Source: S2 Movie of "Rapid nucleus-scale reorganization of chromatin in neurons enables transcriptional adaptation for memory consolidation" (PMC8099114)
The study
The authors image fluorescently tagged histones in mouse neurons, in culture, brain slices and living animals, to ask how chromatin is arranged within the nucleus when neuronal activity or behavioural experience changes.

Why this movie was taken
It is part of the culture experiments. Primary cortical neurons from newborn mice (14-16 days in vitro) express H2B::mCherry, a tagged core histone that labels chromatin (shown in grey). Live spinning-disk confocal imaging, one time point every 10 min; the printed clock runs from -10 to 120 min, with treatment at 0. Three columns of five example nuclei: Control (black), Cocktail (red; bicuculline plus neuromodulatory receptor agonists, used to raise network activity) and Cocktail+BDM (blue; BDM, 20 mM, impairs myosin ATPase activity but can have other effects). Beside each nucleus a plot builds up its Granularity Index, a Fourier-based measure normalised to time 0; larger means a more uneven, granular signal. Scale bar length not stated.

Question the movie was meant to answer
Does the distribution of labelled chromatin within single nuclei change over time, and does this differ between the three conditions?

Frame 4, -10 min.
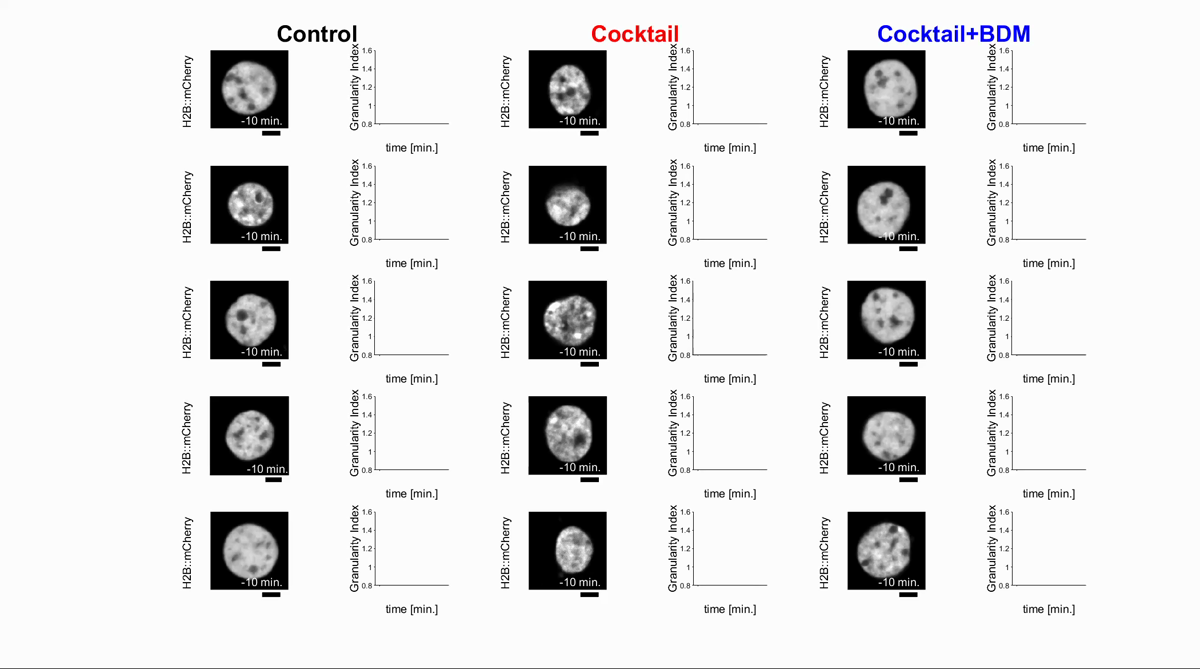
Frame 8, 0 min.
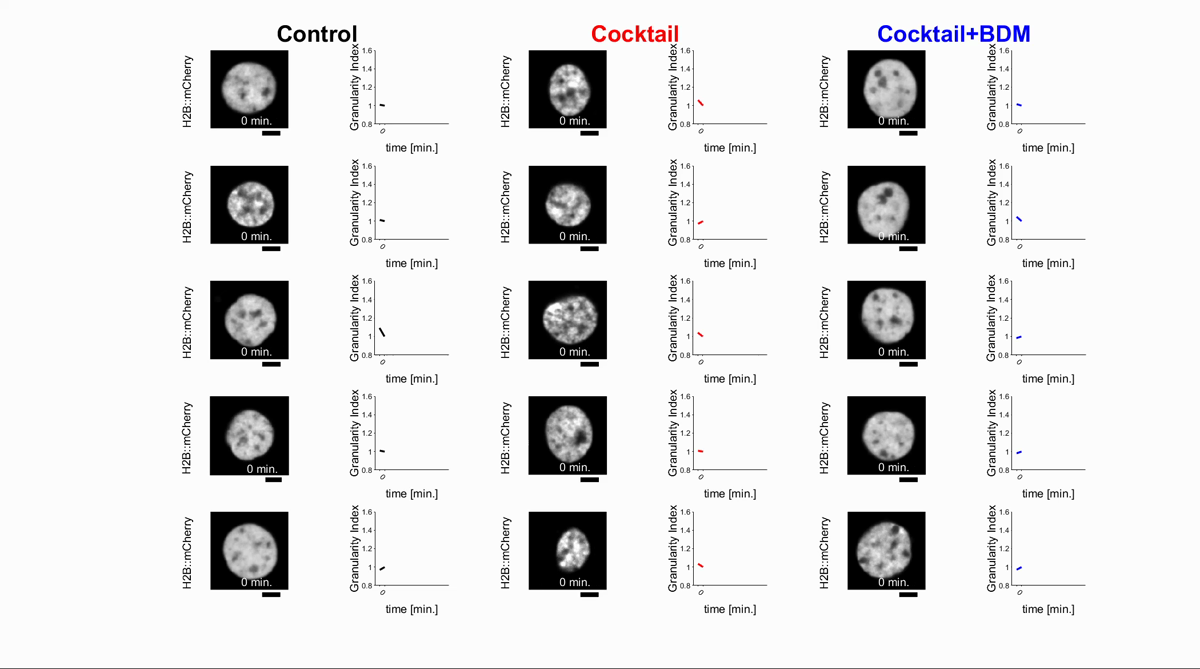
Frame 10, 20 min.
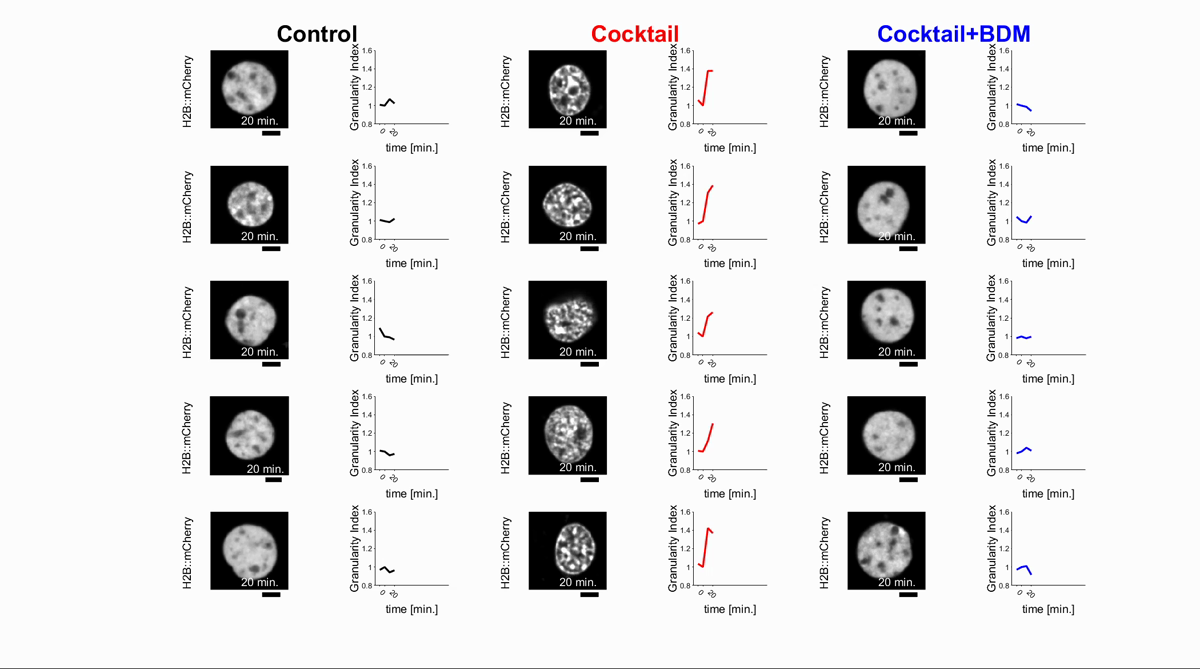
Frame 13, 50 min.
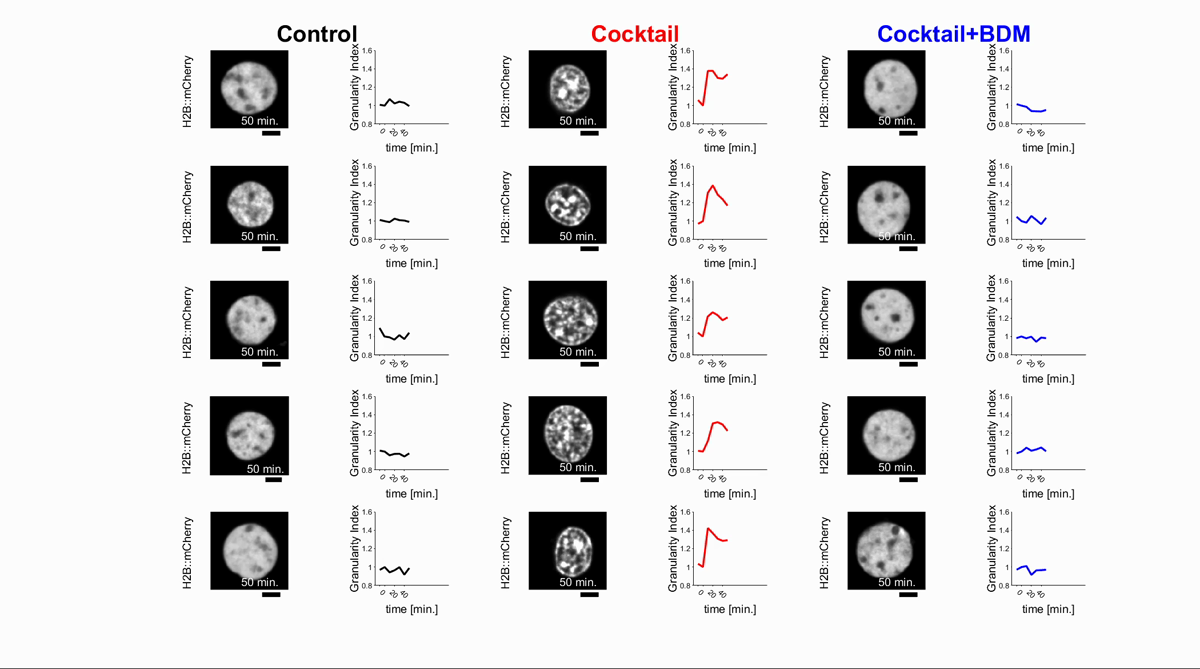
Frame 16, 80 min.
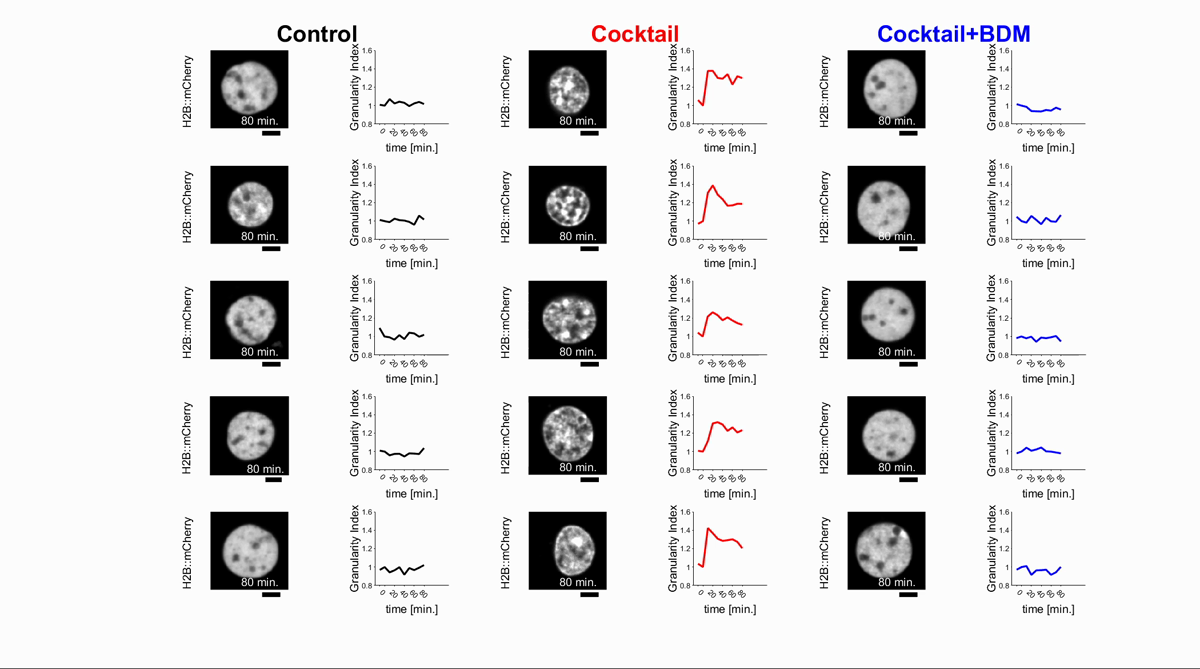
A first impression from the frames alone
Compacted chromatin first forms a fine network, then coarsens into fewer, larger clumps while the index falls. Seen: after the cocktail all five nuclei form fine bright grains and strands by 10-20 min. By about 40-50 min several show fewer, wider clumps with wider dark channels, although their granularity index has already peaked. Inference: there may be two processes, a fast local collapse and then merging or ripening of dense domains, as expected for a condensate or a collapsing polymer network. A single texture index would read the second stage as recovery. Alternatives are a changing optical section or swelling interchromatin channels that push domains together.

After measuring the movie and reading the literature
Some neuron nuclei coarsen after a fine mesh
After strong stimulation the labelled chromatin of cultured neurons breaks into a fine bright mesh, and in five of nine example nuclei the mesh then becomes clearly coarser without losing contrast, a change that the paper's texture index tends to register as decline.

Strong stimulation makes the labelled chromatin of cultured neurons gather into bright grains. The first reader saw two steps: a fine mesh, then fewer, wider clumps while the granularity index falls.

The decisive tests, matched focal planes, 3D domain volumes and scored fusion, cannot be run on one section every ten minutes. What follows concerns the texture of displayed sections.

The fine mesh is present in nine of nine cocktail nuclei across three movies. Coarsening is less general. I compared texture scale and contrast in fixed windows against the fluctuations of eleven control or BDM nuclei. Scale grows beyond control fluctuation, with contrast not falling, in five of nine cocktail nuclei: main-movie cells 2, 3, 4, 5 and one of three in S3. No control or BDM nucleus passes the scale threshold in those windows. No nucleus passes if contrast must also exceed its control limit, and trying three windows favours a positive. Cell 1 coarsens while losing contrast, which plain relaxation explains. The S1 nucleus is within control fluctuation. Two S3 nuclei become finer over the same period.

'Wider' is supported in those five nuclei; 'fewer' is not general. Clump counts fall in three of nine and rise in S3 cell 2.

Simulated gain, gamma, blur and fading do not reproduce the change in cells 2 to 5. Half-nucleus measurements agree in four of the five positive nuclei, and in cell 4 from 30 minutes. Masking the largest bright bodies weakens cells 4 and 5. The main rival is a changing section, since the Methods choose the brightest section each time. Cells 3 and 5 show such jumps; cell 2 and S3 cell 2 keep a recognisable pattern.

The index is the width of a Fourier peak. In the five main-movie cells it follows fineness once contrast is held constant, while its dependence on contrast has mixed sign. Cell 2 is the clearest case: the index drops by about 0.2 from 20 to 50 minutes while contrast rises 29%. Contrast does fall after 60 minutes in all five, so the paper's statement that the label becomes homogeneous again stands.

Fig 1C prints these nuclei and curves, but the text describes only a transient rise. Reversible clustering in stimulated neurons and domain coarsening after transcription inhibition are known. What is left is the order, fine then coarse, in a subset of live neurons, and the caution about the index. Cause is untested: fusion, swelling channels, calcium or energy stress are all open. Reanalysing the authors' stacks with matched planes would decide it.

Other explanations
1. Changing optical section: the brightest section is picked at each time; cells 1, 3 and 5 show plane or pose jumps. Less likely for cell 2 and S3 cell 2. About 30% as the main cause overall.
2. Plain decondensation uncovering the original coarse pattern: predicts falling contrast, so it does not fit the passing windows in the 5 nuclei; it fits cell 1 and the decline after 60 min. About 10% for the 5 nuclei.
3. Measurement noise, blur, saturation or display gain: nulls and controls argue against, but window choice and few nuclei leave about 5-10%.
4. Channel expansion or nuclear volume change instead of clump attraction: cell 2 area falls 1666 to 1502 px from 20 to 50 min while cell 3 rises 1672 to 2043 px (its 20-min section looks partly out of plane). Not separable.
5. Loss of RNA tethers, calcium or energetic stress: known to alter chromatin texture elsewhere; untested here.

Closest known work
PMC6062868 (opened, passages) is nearest for the biology: high K+ or NMDA causes chromatin clustering in neurons within 30 s, progressing with time, calcium dependent, reversible. Fixed electron microscopy; no length-scale measurement found in the passages read.
PMC7921102 (opened, passages) is nearest for the measurement: flavopiridol coarsens chromatin domains reversibly in zebrafish cells and mouse ES cells, scored with contrast and correlation length. Not neurons, no fine-then-coarse course.
PMC9359995 (opened, passages): H2B::mCherry in cortical neurons, staged compaction before staurosporine-induced death, BDM tested.
PMC4635527 (opened, passages) and PMC3694102 (opened, passages): reversible compaction under oxygen/nutrient or ATP deprivation.
PMC8139833 and PMC1853075: search openings only, phase-separation models.
Left as new: the live fine-then-coarse order in a subset of stimulated neurons, and that this paper's index mainly tracks fineness.

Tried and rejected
Requiring both scale and contrast to exceed the control 95th percentile: 0 of 9, so the claim was narrowed to scale rising while contrast does not fall. S1 as a repeat: withdrawn, within control fluctuation. Falling clump number as a general feature: rejected, 3 of 9. 'Index ignores contrast': rejected for cells 3-5. 'Fine and coarse bands peak at different times in cells 2-5': corrected, not in cell 4. Thresholded domain counts, skeleton widths and raw peak density: too jumpy. Fusion by eye in cell 2: bodies seem joined by 40-60 min, not distinguishable from out-of-plane motion. Literature searches found no prior live two-step report in stimulated neurons; open titles and abstracts only.

